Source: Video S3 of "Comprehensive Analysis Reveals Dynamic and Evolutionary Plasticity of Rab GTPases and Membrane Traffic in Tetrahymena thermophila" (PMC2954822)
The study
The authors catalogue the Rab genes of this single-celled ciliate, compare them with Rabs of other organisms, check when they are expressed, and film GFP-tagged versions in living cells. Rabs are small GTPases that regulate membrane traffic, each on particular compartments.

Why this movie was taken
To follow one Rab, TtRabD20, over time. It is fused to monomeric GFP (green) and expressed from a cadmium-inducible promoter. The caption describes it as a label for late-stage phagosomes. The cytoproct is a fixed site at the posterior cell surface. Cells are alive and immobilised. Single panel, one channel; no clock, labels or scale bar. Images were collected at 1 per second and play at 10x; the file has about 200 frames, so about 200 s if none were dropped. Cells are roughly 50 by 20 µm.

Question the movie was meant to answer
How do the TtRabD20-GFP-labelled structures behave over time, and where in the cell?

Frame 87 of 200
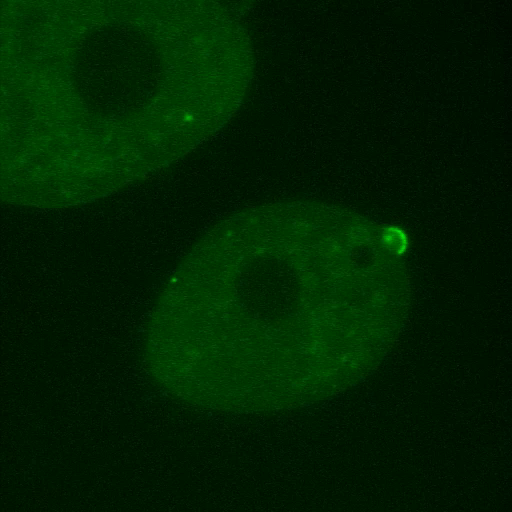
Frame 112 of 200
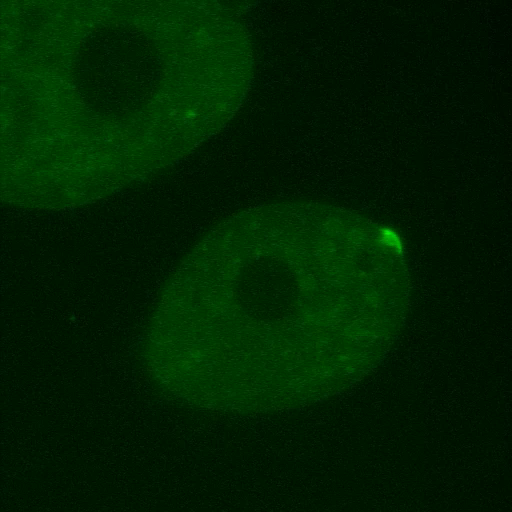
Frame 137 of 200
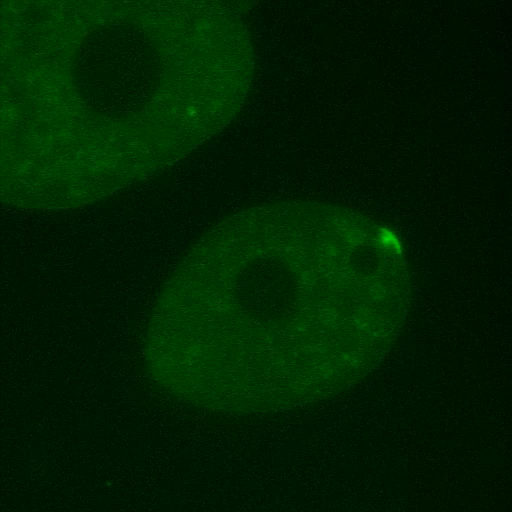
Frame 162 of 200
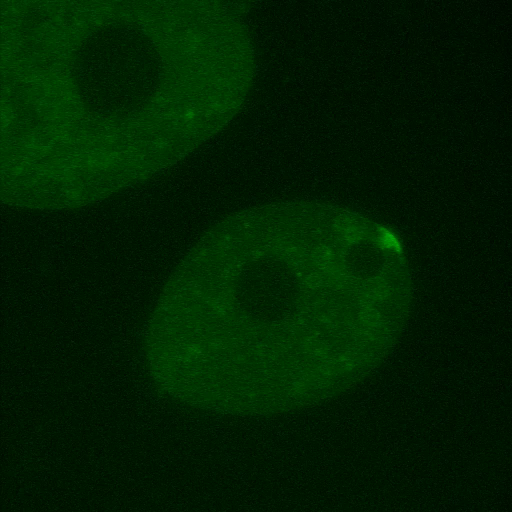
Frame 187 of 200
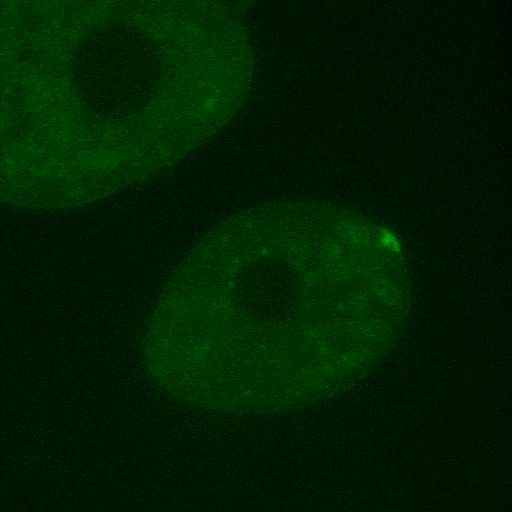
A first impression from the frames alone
TtRabD20 stays on spent phagosome membrane for at least 113 s after opening. Seen: the closed TtRabD20 rim becomes a surface crescent between frames 86 and 87, and a strong TtRabD20 patch stays there to frame 200. It narrows, dims and finally compacts, but never clears. Known: in ciliates spent phagosome membrane is thought to be recovered by endocytosis at the cytoproct. Inference: a Rab needed only to deliver or fuse the phagosome could leave soon after fusion. Its persistence suggests that TtRabD20 also marks, or acts in, retrieval, so 'late phagosome' may describe only half of its domain. Induced overexpression could prolong binding.

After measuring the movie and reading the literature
Rab label lingers where spent phagosomes open
In one cell, all three waste-filled compartments that opened at the exit site left behind Rab-labelled material that faded over minutes, which the paper's own caption already describes as apparent membrane recovery.

What would decide the claim is missing: there is no membrane dye, photobleaching, z-stack, endogenous tag or loss-of-function cell. These files therefore cannot show that TtRabD20 acts in retrieval, or that membrane rather than the Rab alone leaves the site.

What they do show is clear. Tetrahymena empties spent food vacuoles at a fixed slit, the cytoproct. In this movie a TtRabD20-GFP ring becomes a crescent at the cell edge between frames 86 and 87. About a third of the measured label is lost in that frame, though ring saturation and flattening out of plane make that figure uncertain. The remainder declines with a half-time of about 104 s, or 88-105 s across twelve measurement settings. Cytosol bleaches far more slowly, at 561 s. At the end, 54-58% of the first ten seconds' signal is still there.

All three openings in the three TtRabD20 movies leave labelled material, but all three come from one cell. Two occur in Video S2, and their overlapping material mostly clears by about frame 170. 'Never clears' is thus limited to the third opening and to the length of this movie. In Video S4 its patch lasts another 200 frames, contracts to a focus and brightens beside a dim ring.

Part of that brightening counts against a simple recruitment story. The signal jumps around contractile-vacuole discharges, which could move membrane into the plane, and it drifts down over frames 5-75. Between discharges a rise remains, about 32% normalised and 20% raw, and the focus itself grows. The late compaction in this movie also follows a discharge and is small, so it may be mechanical.

My reading is that collapsed phagosome membrane keeps TtRabD20 for minutes, probably while it is retrieved. Passive slow release of an induced GFP fusion is equally compatible with the decline. Videos S1 and S5, of other Rabs, provide no usable test.

The authors already report this. Their caption describes third-phagosome fusion followed by apparent membrane recovery, 'with gradual recruitment or retrieval of RabD20-GFP to newly forming vesicles at the same site'. Figure S4K, Figure S3 and Table 2 give localisation and expression only. The nearest independent result is a Dictyostelium V-ATPase patch that loses two-thirds of its signal in 75 s after phagosome exocytosis; in yeast, the Rab Sec4p is shown to link exocytosis and endocytosis. What is left as new is one cell's kinetics. The finding is real, modest and already described.

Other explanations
1. Passive slow release of an induced Rab from collapsed membrane, with no retrieval role (about 50%; can hold together with the explanation of location). For: induced promoter, smooth decline. Against: the S4 rise between discharges needs new or concentrated label. 
2. A permanent, separate cytoproct compartment (about 10%). For: a faint tail is present before frame 86. Against: it remains from S2 openings, and the ROI rises from about 233 to 670 at this opening. 
3. Focus or cell movement explains persistence itself (about 3%). For: crescent lies several pixels from the ring; vacuole discharge in the same frames. Against: drift at most 0.2 px; closed ring never returns. It remains a serious rival for the late compaction and S4 jumps (about 40%). 
4. Docking or fusion of dim neighbouring vacuoles explains the S4 increase (about 20%). For: dim rings nearby, one abutting the focus. Against: the bright focus itself increases.

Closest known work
PMC2954822 (source, passages read): same movie and same reading; only the kinetics are left as new. 
PMC2796722 (nearest independent paper; passages read): Dictyostelium VatM-GFP remains as a plasma-membrane patch after phagosome exocytosis; about two-thirds goes in 75 s with negligible bleaching; late-endosome markers are also reported at exocytosis sites. Same kind and similar time scale; differs in organism, and in being a transmembrane protein after premature exocytosis. 
PMC4985162 (passages read): yeast Rab Sec4p couples exocytosis to compensatory endocytosis. Same concept of one Rab on both sides, with functional tests; differs in organism and membrane. 
PMC7262877 (search abstract only): Dictyostelium Copine A and postlysosome exocytosis; less close. 
No later TtRabD20 study was found in eight searches.

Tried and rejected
First ROI missed much of the crescent; its patch numbers are discarded, and so is my earlier statement of no saturation: the closed ring has up to 12 near-saturated pixels. 
Bleaching as the whole cause: rejected (cytosol 561 s, patch raw 88 s). 
Absolute comparison across movies: rejected, because backgrounds differ (about 11, 20, 15). 
First S2 ROI included closed rings before opening; a stricter ROI still held 401-431 then, so only its post-opening fall is used. 
Reading the whole S4 rise as recruitment: rejected; only the rise between discharges is kept. 
Opening tied to vacuole discharge: 1 of 3 openings coincides (S3 frames 86-87); S2 openings near 32 and 65 do not match discharges at 85 and 182.

